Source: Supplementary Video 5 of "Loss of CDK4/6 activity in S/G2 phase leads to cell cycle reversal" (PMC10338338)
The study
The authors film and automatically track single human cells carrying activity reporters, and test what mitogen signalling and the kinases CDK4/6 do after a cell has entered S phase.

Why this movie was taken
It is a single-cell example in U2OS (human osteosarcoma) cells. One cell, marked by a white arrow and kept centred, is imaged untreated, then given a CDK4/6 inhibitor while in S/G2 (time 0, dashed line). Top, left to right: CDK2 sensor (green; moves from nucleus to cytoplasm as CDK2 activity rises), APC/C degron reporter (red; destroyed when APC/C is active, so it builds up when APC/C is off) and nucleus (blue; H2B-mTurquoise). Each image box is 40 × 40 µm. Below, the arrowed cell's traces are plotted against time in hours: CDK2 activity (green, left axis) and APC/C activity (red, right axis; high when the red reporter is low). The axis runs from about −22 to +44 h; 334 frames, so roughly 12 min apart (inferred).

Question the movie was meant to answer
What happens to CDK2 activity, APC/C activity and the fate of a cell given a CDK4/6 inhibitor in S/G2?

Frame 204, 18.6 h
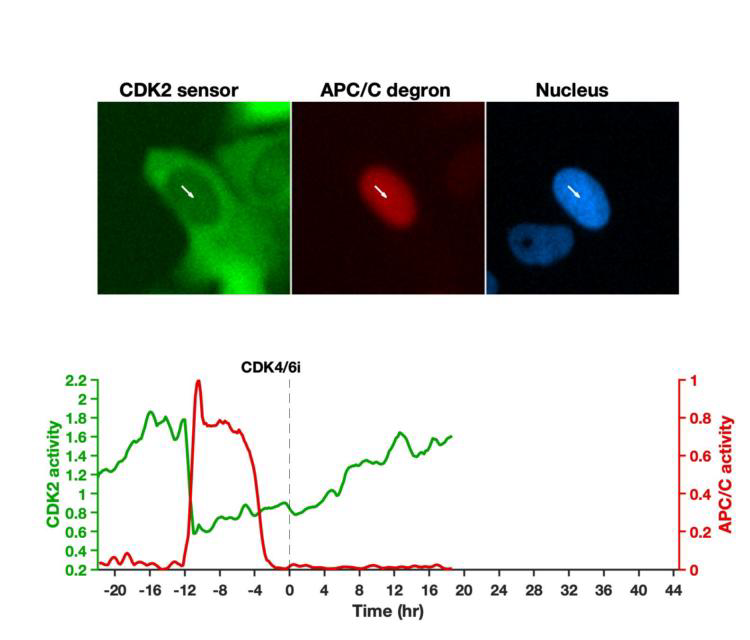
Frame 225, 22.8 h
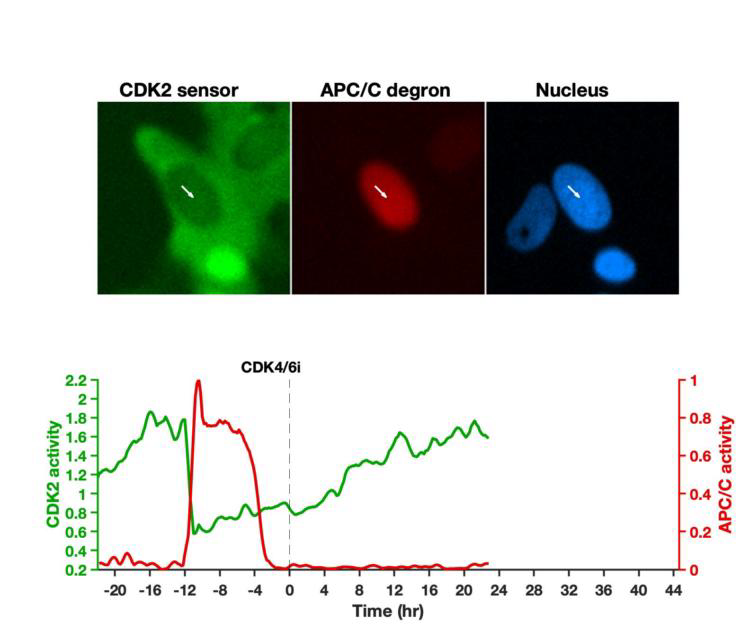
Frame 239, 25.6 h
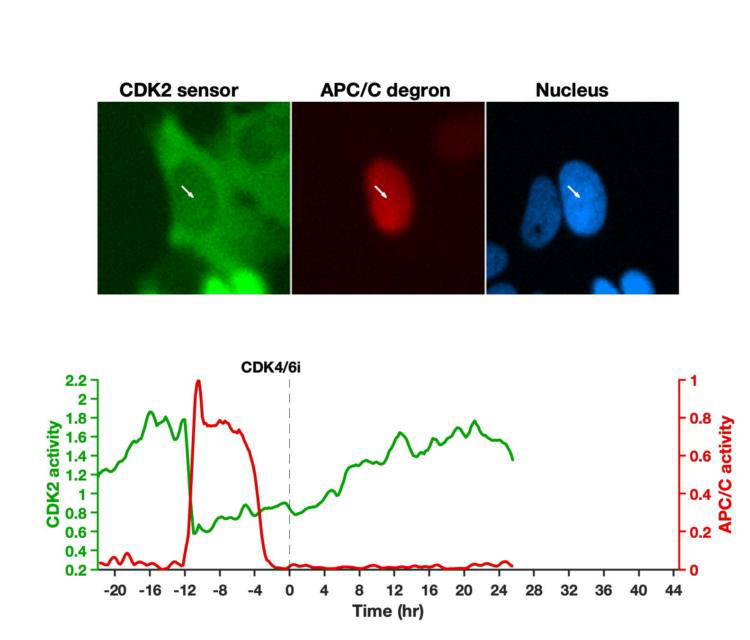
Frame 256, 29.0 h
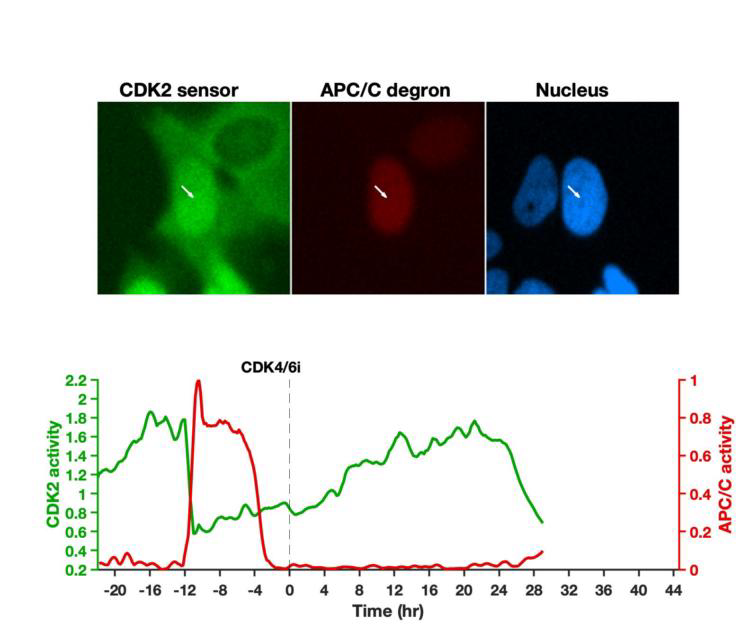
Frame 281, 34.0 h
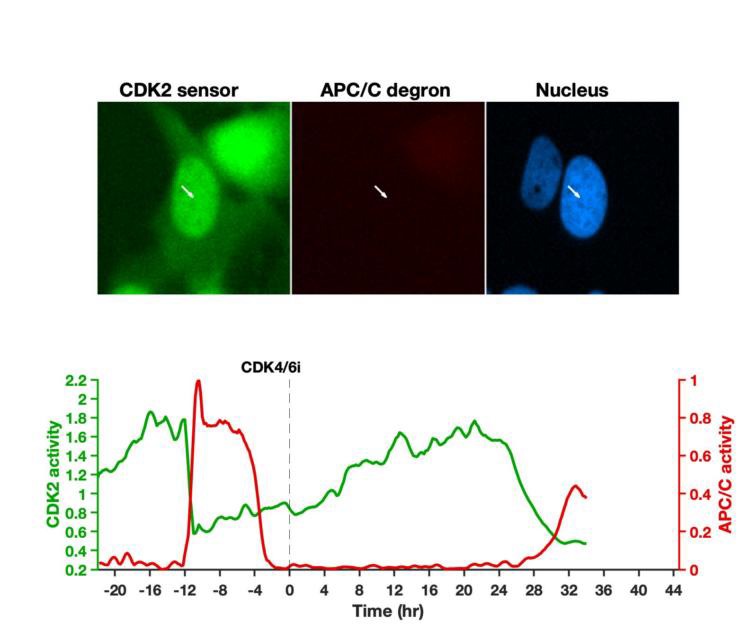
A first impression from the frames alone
A cell past APC/C inactivation leaves S/G2 without mitosis after about a day of high CDK2 activity. Frames: CDK2 activity reaches about 1.77 near 21 h, close to the mother's pre-mitotic level, and then falls to about 0.47. Sensor returns to a nucleus with smooth H2B, and degron disappears by about 32 h. No envelope breakdown or division is seen. Established: the usual model treats APC/C inactivation as commitment to divide. Inference: with CDK4/6 inhibited, cyclin A is probably no longer replaced, so CDK2 activity lasts only as long as the remaining cyclin A. The long delay before the fall is the unexplained part. Loss of new synthesis from time 0 would be expected to show sooner, so something supports CDK2 for many hours. p21 induced by replication damage is a real alternative.

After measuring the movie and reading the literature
Drugged cell quits S/G2 without dividing
One cancer cell given a CDK4/6 blocker just after it began copying its DNA kept its division engine running for about a day, then shut it off and was not seen to divide, which is the result the source paper was published to report.

What cannot be tested comes first: this movie carries no cyclin A2, p21 or damage marker, so the cause in this one cell is inferred. I found no p21-null U2OS test in the paper.

The event is real, in 1 of 1 tracked U2OS cell. The cell was born about 11 h before drug and switched off APC/C at about -3.6 h, so it met the CDK4/6 inhibitor in early S phase. CDK2 activity rose from 0.88 to 1.75 at 21.2 h (mother's maximum 1.84), fell below 0.6 at 29.9 h and stayed near 0.49; APC/C activity was half-risen at 30.8 h. My image measurement agrees: the cytoplasm/nucleus sensor ratio drops from 1.56 to 0.47 (midpoint 27.0 h) and degron from 121 to 3 grey levels. The nucleus was segmented in 133 of 133 frames from 18 h without condensation or split; the same measure caught the mother's mitosis. Two neighbours round up or divide after drug.

Two of four other movies, one cell each, repeat it (MCF-10A, MCF7). The DMSO cell and the drugged cell that divided first do not.

The reader's inference, CDK2 lasting as long as leftover cyclin A2, is the authors' conclusion from populations: drug lowers cyclin A2 mRNA within 2 h through p107/p130 while protein and CDK2 persist, and unregulated cyclin A2 prevents exit. Destabilising cyclin A2 shortens exit. The claim that the delay is unexplained fails: U2OS cyclin A2 half-life is about 17 h, and the U2OS exit clock with mitosis blocked has a median of 25.2 h and a spread to about 45 h.

Three things go against a simple reading. Without CDK1 inhibitor, U2OS exits peak near 15-17 h, so 30 h is late. The cell was about 33 h past S-phase start, beyond the 19.4 h median to mitosis, so mitosis was also delayed for an unknown reason. And CDK2 doubled under drug rather than only decaying.

Rivals were partly tested. Vehicle U2OS exit at a few per cent against about 20% with drug near S-phase start, and fixed U2OS cells give about 2% against 11%, but vehicle cells with equally long S/G2 were not compared. Exit persists in p21-null MCF-10A. DNA damage can give the same end state through p21, and one later paper saw no mitosis bypass with CDK4/6 inhibition in G2 RPE-1 cells, so p21 stays open here.

The paper reports this phenomenon in title, abstract and text, citing this video. Nothing new remains; interest is low.

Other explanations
1. p21/DNA-damage exit from G2; about 0.2, not excluded in U2OS. For: G2 damage causes p53/p21-dependent mitosis bypass with CDK2 loss then cyclin loss (PMC12316910); CDK activity persists after damage in RPE and U2OS, and damaged G2 cells exit after a delay (PMC5418196); this cell's S/G2 is long. PMC12316910 also reports that CDK4/6 inhibition in G2 RPE-1 cells does not trigger mitosis bypass, which speaks against drug action alone, though late-G2 drug addition would reconcile it (inference). Against: drug raises exit in p21-/- and p21-/- sip27 MCF-10A cells, and unregulated cyclin A2 rescues. It could also be only why mitosis was late.
2. Spontaneous exit of a slow cell, unrelated to drug; about 0.08. Vehicle-treated U2OS leave at a few per cent, against about 20% with CDK4/6i near S-phase start; fixed U2OS G0-like cells about 2% against 11%, P=0.011. Vehicle cells with equally long S/G2 were not compared, so the reader's own refutation test is only partly met.
3. Missed mitosis or tracking swap; about 0.01. 133 of 133 frames segmented without condensation or jump.
4. Bleaching, display or focus; about 0.01. Opposite changes in channels, neighbour keeps degron.

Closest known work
Nearest: PMC10338338 (opened; the source). Same cell, phenomenon and mechanism; nothing is left as new except that the cause was tested in populations, not in this cell.
PMC12316910 (opened): G2 DNA damage causes p21-driven mitosis bypass, and CDK2 inhibition alone suffices. Same end state, different trigger; it reports no bypass from CDK4/6i in G2 RPE-1 cells.
PMC5418196 (opened): CDK activity persists after DNA damage until p21-dependent G2 exit; trigger etoposide/NCS.
PMC12871375 (opened; 2026 preprint): p21-dependent G2 exit under PARP inhibitor or doxorubicin; CDK4/6i there traps polyploid G0 cells.
PMC8922273 (search abstract only): replication problems after release from prolonged CDK4/6i G1 arrest; this cell was past G1 at drug.

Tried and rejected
Digitisation in a check used coordinates from a rescaled view and was about 0.1 too high; redone from tick marks. Panel detection in a check failed; crops from a check replaced it. H2B as a DNA-content proxy was measured but not relied on. The plotted APC/C plateau (0.35) against near-zero degron was noticed and not resolved; nothing rests on it. Matched long-S/G2 vehicle U2OS cells and p21-null U2OS cells could not be examined.

